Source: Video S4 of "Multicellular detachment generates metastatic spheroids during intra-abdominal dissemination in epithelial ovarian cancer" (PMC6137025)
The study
The authors grow human epithelial ovarian cancer cell lines as free-floating 3D organoids, film them live, and also use mouse tumour models, to ask where the multicellular spheroids found in abdominal fluid (ascites) come from.

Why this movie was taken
It is one of a set of organoid time-lapses made with an apoptosis reporter, to follow the behaviour and fate of individual cells and groups of cells. The cells are OV90, a line originally isolated from malignant ascites. Organoids were formed in hanging drops for 24 h, then moved to non-adhesive chambers in medium with 20% methocel, without embedding in extracellular matrix. The grey image is DIC; CellEvent Red dye (2 µM) gives red fluorescence where caspases 3 and 7 are active, a sign of apoptosis. Single view, 20x objective, at 37 °C and 5% CO2. Images were taken every 10 min in recordings of 15–22 h; which part this clip covers, and whether every time point is kept, is not stated. No clock or scale bar is visible.

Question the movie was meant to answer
How do cells at the organoid surface behave over time, and does caspase activity appear in any of them, where and when?

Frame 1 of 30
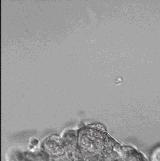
OV90 cells, an ovarian cancer line taken from ascites, are living here as a free-floating organoid whose outer cells face medium with no surrounding matrix. The cells hold together through cell–cell adhesion, with cadherins the usual link in epithelia, while cortical actomyosin tension tends to round each cell up. The balance between the two decides whether a surface cell lies flat against its neighbours, bulges out or comes away. Detachment normally threatens an epithelial cell with anoikis, a caspase-driven death, so the CellEvent dye tests whether cells at the edge activate caspases 3 and 7, and whether this happens before or after any loss of contact.

At the start the organoid is cohesive but uneven. Several granular cells dome outward with clefts between them, suggesting incomplete compaction, whereas the flank of the central mound has a smooth, taut edge, probably cells stretched over their neighbours. A thin cap sits on the mound's crest, either a flattened cell or a broad protrusion. A small cluster of round bodies clings to the surface beside the mound, perhaps blebs or cell remnants, and a tiny particle floats free, its origin unknown. No clear caspase 3/7 signal appears in any cell, so the visible surface shows no detectable apoptosis yet.

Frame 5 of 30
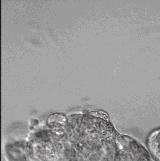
One rounded body beside the mound, a single cell or a small group, is changing how it sits in the organoid: a granular dome gives way within one step to a clear body with a bright inner compartment, and it now stands proud with its base still wedged among its neighbours. That step coincides with a large shift of the whole aggregate, so a roll bringing another part of the surface into view is as likely as real rounding, in which cortical tension would outcompete adhesion or a vacuole or bleb would swell. Nested contours inside it could also be overlapping cells. Mitotic rounding is possible, but no chromosomes can be made out. The aggregate's higher position is not growth, because all its parts move together.

Caspase 3/7 signal in this body is no stronger than the faint tint seen elsewhere in the organoid, so rounding has not brought detectable apoptosis. A speck passing through the medium is briefly tinted, possibly a caspase-positive fragment of unknown origin. Elsewhere the crest cap and the small round bodies stay attached, while the mound's outline has become more even, hinting at local compaction.

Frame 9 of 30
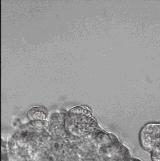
The rounded body beside the mound is rising out of the organoid surface. Its base was wedged among its neighbours; now it perches on top, with a distinct contour beneath it, as if neighbouring cells are closing under it. That resembles extrusion in other epithelia, where neighbours' actomyosin squeezes a cell out, although organoid roll could exaggerate the change. Inside, bright material lies in a compact inner body under a clearer shell, which could be cytoplasm drawn back within a bleb or one cell overlapping another.

A weak caspase 3/7 signal appears in this body late in the interval and is already fainter now, while the mound beside it shows almost none. Low caspase activity is therefore possible, but a signal this faint and brief does not show that the body is dying. Clear rounding came before the signal, and the body still touches the organoid, so complete detachment is not needed to trigger it.

The crest cap bulges more but stays attached and unlabelled. A lobed cell group nearby comes further into view as the organoid drifts.

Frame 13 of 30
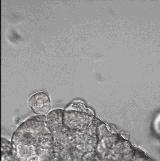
The rounded body now stands almost clear of the organoid and carries weak caspase 3/7 signal in every frame of this interval, edging up toward the end, while the mound's cells stay near background. Low caspase activity in it is therefore likely, but the signal is faint and the body has neither shrunk nor fragmented, so commitment to death is not shown. It has become a near-sphere resting at the cleft between two surface domes by a narrow contact, while the surface below presents a smooth, continuous edge. Neighbours may have sealed beneath it, as they do around extruding cells in other epithelia (PMC7810754). However, the focus jumps early in this interval, sharpening the body's outline and that edge together, so neither the closure nor the last part of the lift can be timed.

A faint, shifting tint in the large lobe below is too weak to call apoptosis; it could be a dying cell deeper inside or background. A granular body attached to the lobe's outer side is only partly in view and shows no clear signal. The crest cap rises into a clear, folded peak but remains attached and without convincing signal, so protruding does not by itself mean dying.

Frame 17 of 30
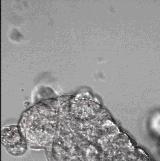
The organoid rolls as a unit, most strongly at the end of the interval, and the rounded body stays attached instead of floating away. It remains a sphere on its narrow contact at first, then looks broader-based and finally blurred and half hidden behind the lobe, while still shifting with the organoid. That is more likely a turn out of focus than re-entry into the organoid, so some adhesion evidently still holds it.

Its caspase 3/7 signal fades to background while its outline is still sharp. Cleaved CellEvent dye normally stays bound to DNA, so the loss suggests activity near the detection limit, a labelled nucleus turning out of focus or, less likely, dye leakage. The body shows no fragmentation, so its earlier signal did not lead to visible death.

The roll also brings a pair of rounded, granular bodies on the lobe's outer side, partly visible before, fully into view. They carry a patchy caspase 3/7 signal, already present one frame earlier when only their edge showed: a new candidate for apoptosis in contact with neighbours. The lobe's underside now faces medium, revealing it as an overhanging cell group still joined to the organoid. Its own scattered tint stays ambiguous, and the crest cap remains attached.

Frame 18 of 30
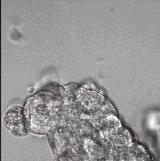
The organoid keeps rolling as a unit in this single step: the lobe, its attached bodies and the mound all shift together, so adhesion still holds the aggregate together as it turns. This movement is too coordinated to be cells crawling or growing, and drift in the medium probably drives it.

The pair of bodies on the lobe's outer side now looks like one rounded, granular mass pressed against the lobe along a broad, flattened contact. One body probably lies behind the other in this view; fusion or rapid compaction is less likely. That breadth of contact suggests a cell or small cluster still adhering, rather than loose debris.

Weak caspase 3/7 signal now lies mainly near this contact and within the adjoining lobe instead of clearly filling the outer body. This weakens my earlier assignment of apoptosis to one of the pair; a deeper dying cell or background remains possible. The rounded body is now only a blurred shadow at the lobe's upper edge, but the shadow has shifted with the organoid, so the body is probably still attached there outside the focal plane. The crest cap blurs behind the mound but stays attached.

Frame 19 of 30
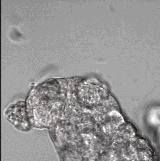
The organoid keeps turning as one cohesive piece, and its cells stay joined while different surfaces come into view. The cleft between lobe and mound gives way to a smooth, taut edge running across both. A stretched cell or cortical tension probably bridges the two, but one step cannot separate real compaction from the roll exposing a different contour. The domed cells along the mound's flank keep their arrangement as they shift together, which argues against extensive rearrangement there.

The mass on the lobe's outer side changes from rounded to tapered, with a lumpy, granular surface, yet remains attached. Such lumpiness could mean several small cells, blebbing or a side view of the same cluster. Its caspase 3/7 signal is only a faint tint, now within the mass toward its upper part, while the lobe's tint has weakened. This keeps the mass a possible but unproven apoptotic site. The rounded body is still only a blurred shadow above the lobe. It keeps its place beside the boundary with the mound, so the body has probably not left.

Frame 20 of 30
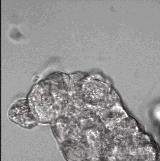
The organoid is still turning as one cohesive body, and the surface between lobe and mound is again divided into separate cells. Two low domes now meet at a narrow cleft with a seam running inward, probably a cell–cell boundary where adhesion holds the flanks together while cortical tension rounds each free surface. The smooth edge I read as a possible bridging cell or tension was therefore probably a passing view of this surface, not lasting compaction. Along the mound's flank, neighbouring cells keep their order as they shift together.

The mass on the lobe's outer side regains a rounded, smooth outline over its granular interior and keeps its broad contact. A reversal this quick favours roll over blebbing or breakdown, so its earlier lumpiness is poor evidence of dying. Faint caspase 3/7 tint lies in its upper part near the contact and in patches within the lobe, so low activity remains possible but apoptosis is unproven. The rounded body's shadow rises with the organoid and stays over the same part of the lobe, so it probably remains attached, though its state cannot be read out of focus.

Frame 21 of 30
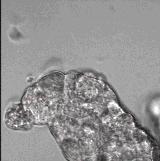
The organoid keeps turning as one cohesive body, and the boundary between lobe and mound now shows as a longer, straighter seam running inward from the cleft. This supports a real cell–cell interface under tension. It was probably brought into better view by the turn, since adhesion is unlikely to build a new boundary in one step. Along the mound's flank, a wedge-shaped cell looks more compact but keeps its sharp boundary with the next dome, so neighbours are not visibly separating.

The mass on the lobe's outer side is lumpy again, with a scalloped rim and coarser granules, yet stays attached. Its switching between lumpy and smooth weakens my preference for roll alone: blebs can form and retract within minutes, so surface blebbing is possible again. Blebbing would not prove death, and caspase 3/7 tint remains faint in the mass and lobe. A tiny round body near the lobe's upper edge moves along with it, so it is probably still tethered. It has kept company with the lobe since before the rounded body blurred, so it is probably a bleb or remnant that already clung there, not a piece newly shed by that body, whose shadow still lies further along the edge.

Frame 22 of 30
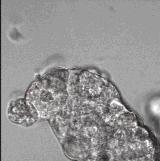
The organoid keeps turning as one cohesive body, and its free surface again runs smoothly across lobe and mound, yet the seam between them persists beneath that edge, now slightly bent. The two flanks therefore remain separate but adherent. The surface cleft is shallow, so small changes in tilt or cortical tension could hide it without cells fusing or rearranging.

The mass on the lobe's outer side rounds up again with a smoother rim and coarse granules inside, still pressed against the lobe along a curved boundary. Repeated return to an intact outline argues against progressive apoptotic fragmentation; reversible blebbing or roll both remain possible. A dark, granular patch appears within the lobe, perhaps a nucleus or a deeper cell turning into focus.

Caspase 3/7 tint is now barely detectable, limited to the lobe's outer rim near the mass, so the earlier patches were not sustained. The tiny body now touches the lobe's upper edge, supporting tethering.

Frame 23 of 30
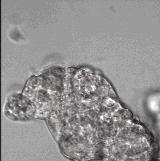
The organoid keeps drifting and turning with its cells joined, and the mass on the lobe's outer side now appears to sit more broadly against the lobe. It was rounded, with a sharp curved boundary; now it looks wider and flatter, its underside runs almost straight into the lobe's, and the boundary has blurred. Spreading adhesion could do this, but one step of turning could equally overlap the two, so fusion or reintegration is not shown. Its outer rim stays intact, giving no sign of apoptotic fragmentation.

The seam between lobe and mound softens into a pale, diffuse band, probably because the interface has tilted away from the focal plane rather than been lost. Cells along the mound's flank, including the bright-edged wedge, keep their order. The tiny body on the lobe's upper edge is no longer distinct, so its tethering cannot be followed. Caspase 3/7 signal is not convincing in the mass or lobe, so their earlier faint tints still do not amount to sustained apoptosis.

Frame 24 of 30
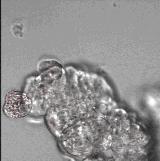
The mass on the lobe's outer side now shows the most convincing caspase 3/7 signal so far, making apoptosis in it likely while it still touches the lobe. The signal fills most of the body, several times above the rest of the organoid, and fades toward the lobe; the body is a compact, coarsely granular sphere with a sharp rim. Caspase cleavage of cytoskeletal and adhesion proteins could help it round up and loosen, but it has neither fragmented nor detached. The flattening I noted last time was therefore probably a passing view, not spreading adhesion.

The focal plane has also shifted, so some of the signal's sudden rise may be dye coming into focus, and earlier faint or absent signal does not prove caspases were inactive.

The blurred shadow above the lobe resolves into a clear, smooth dome seated on its edge. It lies where the rounded body sat and where its shadow stayed as the organoid turned, so it is probably that body, still attached. It carries only a trace of signal near its base. Faint patches in the lobe and along the mound's underside remain ambiguous, while most surface cells stay cohesive and unlabelled.

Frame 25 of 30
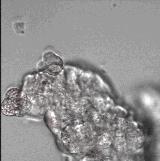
The mass on the lobe's outer side keeps its caspase 3/7 signal for a second frame, somewhat weaker, and no longer shows a single round outline. It reads as two or three rounded, granular bodies. The outer ones carry most of the signal, while the one overlapping the lobe is no brighter than the lobe itself. Apoptotic blebbing or early fragmentation could do this, since caspase-cleaved ROCK1 drives actomyosin contraction and blebbing (PMC11139034). The turn could equally separate cells that were overlapping, which would fit the pair first seen here, and the mass's outer edge now lies at the limit of the view. No piece is seen coming free.

The dome on the lobe's upper edge rises into a taller, lobed body, with a smaller bulge beside it and a granular, lens-shaped part at its base. That suggests two or three rounded cells lifting further out of the surface, though large blebs remain possible. It has no convincing signal, so protrusion and caspase activity remain uncoupled here. A faint patch persists at the mound's underside, making low caspase activity there more plausible. Flank cells stay cohesive.

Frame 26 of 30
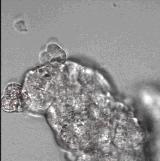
The caspase 3/7-positive mass keeps its signal for a third frame while still attached to the lobe, which strengthens the case for apoptosis there. The signal lies mainly in the lower body and beside the contact, and the granules look coarser and darker, as expected if the cytoplasm is condensing. The mass still reads as two or more joined bodies and none is seen coming free, so fragmentation is not established and overlapping cells remain possible.

The body on the lobe's upper edge keeps rising relative to the surface beneath it and now shows two rounded, finely granular lobes with a boundary between them. It looks more like a small group of cells, or one blebbing cell, than a clear bleb, and it still has no convincing caspase signal. The lens-shaped part at its base is no longer distinct, either lifted out with the rest or turned out of view.

The patch at the mound's underside has faded and a faint one appears deeper in the mound, so I gave the former too much weight as caspase activity. The mound's flank cells remain cohesive.

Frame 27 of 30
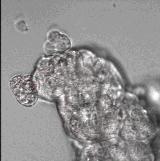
The caspase 3/7-positive mass keeps its signal for a fourth frame and still moves with the lobe as the whole organoid shifts and turns, so apoptosis without detachment remains the best reading. The signal now lies mainly in its upper body and along the contact, while the lower body, labelled last time, is almost clear. Either the turn has rearranged overlapping cells or the signal is near its detection limit; the lower body keeps an intact rim, and no fragment has come free.

The body on the lobe's upper edge is beginning to lag behind the organoid: it rises along with it but follows less than half of its sideways shift, so its contact is probably slipping or stretching. It has been lifted until it sits on the rim by its base, with granules throughout and two or three rounded lobes divided by a notch, which fits a small cell cluster or a blebbing cell. It still has no convincing caspase signal.

The faint patch deep in the mound has gone, so it was not sustained activity. The mound's cells stay cohesive, with the turn exposing clearer furrows between cell groups.

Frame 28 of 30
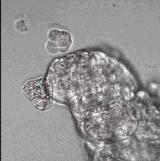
The granular body on the lobe's upper edge has probably separated from the organoid without detectable caspase 3/7 activity at release. A thin strip of medium now lies beneath a closed lower outline, and the body stays almost in place while the organoid shifts away. Two or three rounded lobes remain joined by sharp boundaries, favouring a small cell cluster over one blebbing cell. Adhesion within the cluster has probably outlasted its weaker link to the lobe, which drift could have pulled apart. A thin tether or contact outside the focal plane remains possible. The cluster is probably the rounded body that perched on this edge earlier: it left from the same site and is of similar size. If so, that body was several cells, or became so while out of focus, and its weak early caspase signal did not last.

In contrast, the caspase 3/7-positive mass travels with the lobe, so it is still firmly attached. Its signal persists for a fifth frame, strongest along the contact, but has fallen to about half its level when it came into focus, and its tapered outline could reflect turning or deformation. Here, apoptosis and detachment are uncoupled: the labelled cells stay while an unlabelled cluster leaves. The mound shows only faint, scattered tint, and its cell groups remain cohesive.

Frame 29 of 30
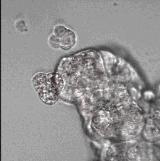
The unlabelled cell cluster is now more clearly free of the organoid. It rises slightly as the organoid drifts sideways, and the strip of medium between them has widened with no visible tether, strengthening the case for detachment. Its three or four rounded cells or lobes stay packed together while the cluster turns, so adhesion within it still holds. It shows no convincing caspase 3/7 signal, so leaving has not yet brought detectable apoptosis, though one step is too short to judge survival or anoikis.

The caspase 3/7-positive mass moves with the organoid and keeps its signal for a sixth frame, now speckled more widely and still strong along the contact. A notch and a rounded body overlapping the lobe favour two or more adjoining cells over one deforming cell, and no fragment has come free.

A sharp seam now runs inward from the organoid's crest, probably a cell–cell boundary turned into focus rather than a new split. Faint tint nearby and along the flank remains ambiguous.

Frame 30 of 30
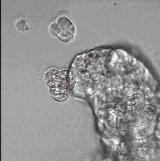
The unlabelled cell cluster is now clearly free: it rises further as the organoid drifts sideways, and the medium between them, about half the cluster's width or more, shows no tether. Its lobes stay packed as it turns, so adhesion between its cells outlasts their link to the organoid. It still shows no convincing caspase 3/7 signal, fitting release without detectable apoptosis at the time, but later anoikis cannot be excluded. A smaller unlabelled body nearby was already in the medium long before the cluster left, so it was not shed in this event.

The caspase 3/7-positive mass still travels with the lobe and keeps signal for a seventh frame, now mainly along the contact and weaker in its outer part. Its outline has become more scalloped, which could mean apoptotic blebbing or several overlapping cells turning, and no fragment has come free. Since the strongest signal overlaps the lobe's edge, some may come from the lobe itself.

The crest seam has vanished under a continuous surface, supporting a boundary turned out of view rather than a split. The clip ends with death and detachment still uncoupled.

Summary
OV90 cells form a cohesive organoid, probably through balanced cell–cell adhesion and cortical tension. Without surrounding matrix, surface cells can bulge, stay or leave. If every 10-min image was kept, the clip spans about 4.8 h; focus jumps near frames 11 and 24 limit what can be timed.

By frame 5 (~40 min), one surface body, a cell or small group, looked rounded. By frame 13 (~2 h), it perched on a narrow contact above a continuous surface. Its weak caspase 3/7 signal, seen in about frames 8–14, was gone by frame 16 (~2.5 h). From frame 17 it blurred, but its shadow turned with the organoid and stayed at the same site. There, after refocus at frame 24 (~3.8 h), a lobed body of similar size appeared, probably the same one. It lifted, lagged behind the organoid by frame 27, separated by about frame 28 (~4.5 h) and was clearly free at frame 30.

On the lobe's outer side, a granular mass carried faint signal from frame 16 that was lost by frame 23, then a clear one from frame 24 that fell by about half by frame 28. It became scalloped but stayed attached and shed no visible fragment. Most organoid cells stayed joined throughout.

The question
The movie answers the question partly. Surface cells round up, protrude and sometimes leave, while most remain cohesive. Caspase 3/7 activity appears weakly and briefly in the perched body and most convincingly in the attached lateral mass (frames 24–30). A multicellular-looking cluster detaches in frames 28–30 without signal above the organoid's background. Thus, visible caspase activity is neither sufficient for detachment over this period nor evidently required at release. One event, low signal and a single view cannot establish the cluster's later survival or how often spheroids form this way. In other work, ovarian cancer spheroids that detached collectively had less caspase activity per cell than those built from detached single cells (PMC9977464), which fits but is not tested here.

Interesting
1. The departing body stays packed after release, suggesting that adhesion within it outlasts its link to the organoid. Release is fairly certain; several cells are probable. Membrane and nuclear labels in 3D could count cells, and E-cadherin imaging or blockade could test the mechanism.

2. The caspase-positive mass stays attached for seven frames. Neighbours may retain dying cells, or dismantling may simply be slow; the signal could also be partly the lobe's. It is also several times weaker than in the single protruding cell of the companion OV90 caspase recording, if both are displayed alike. I am moderately confident that the mass contains apoptotic cells. Confocal CellEvent with annexin V, membrane labels and a caspase inhibitor could locate the signal and test its role.

3. The perched body is probably the cluster that later left, which would make this one slow release over several hours, with any early caspase activity transient. Six blurred frames leave room for a different body, so confidence is moderate; extrusion by neighbours and sublethal caspase activity are less certain still. 3D actomyosin imaging, a ratiometric caspase reporter and lineage tracking could test them.

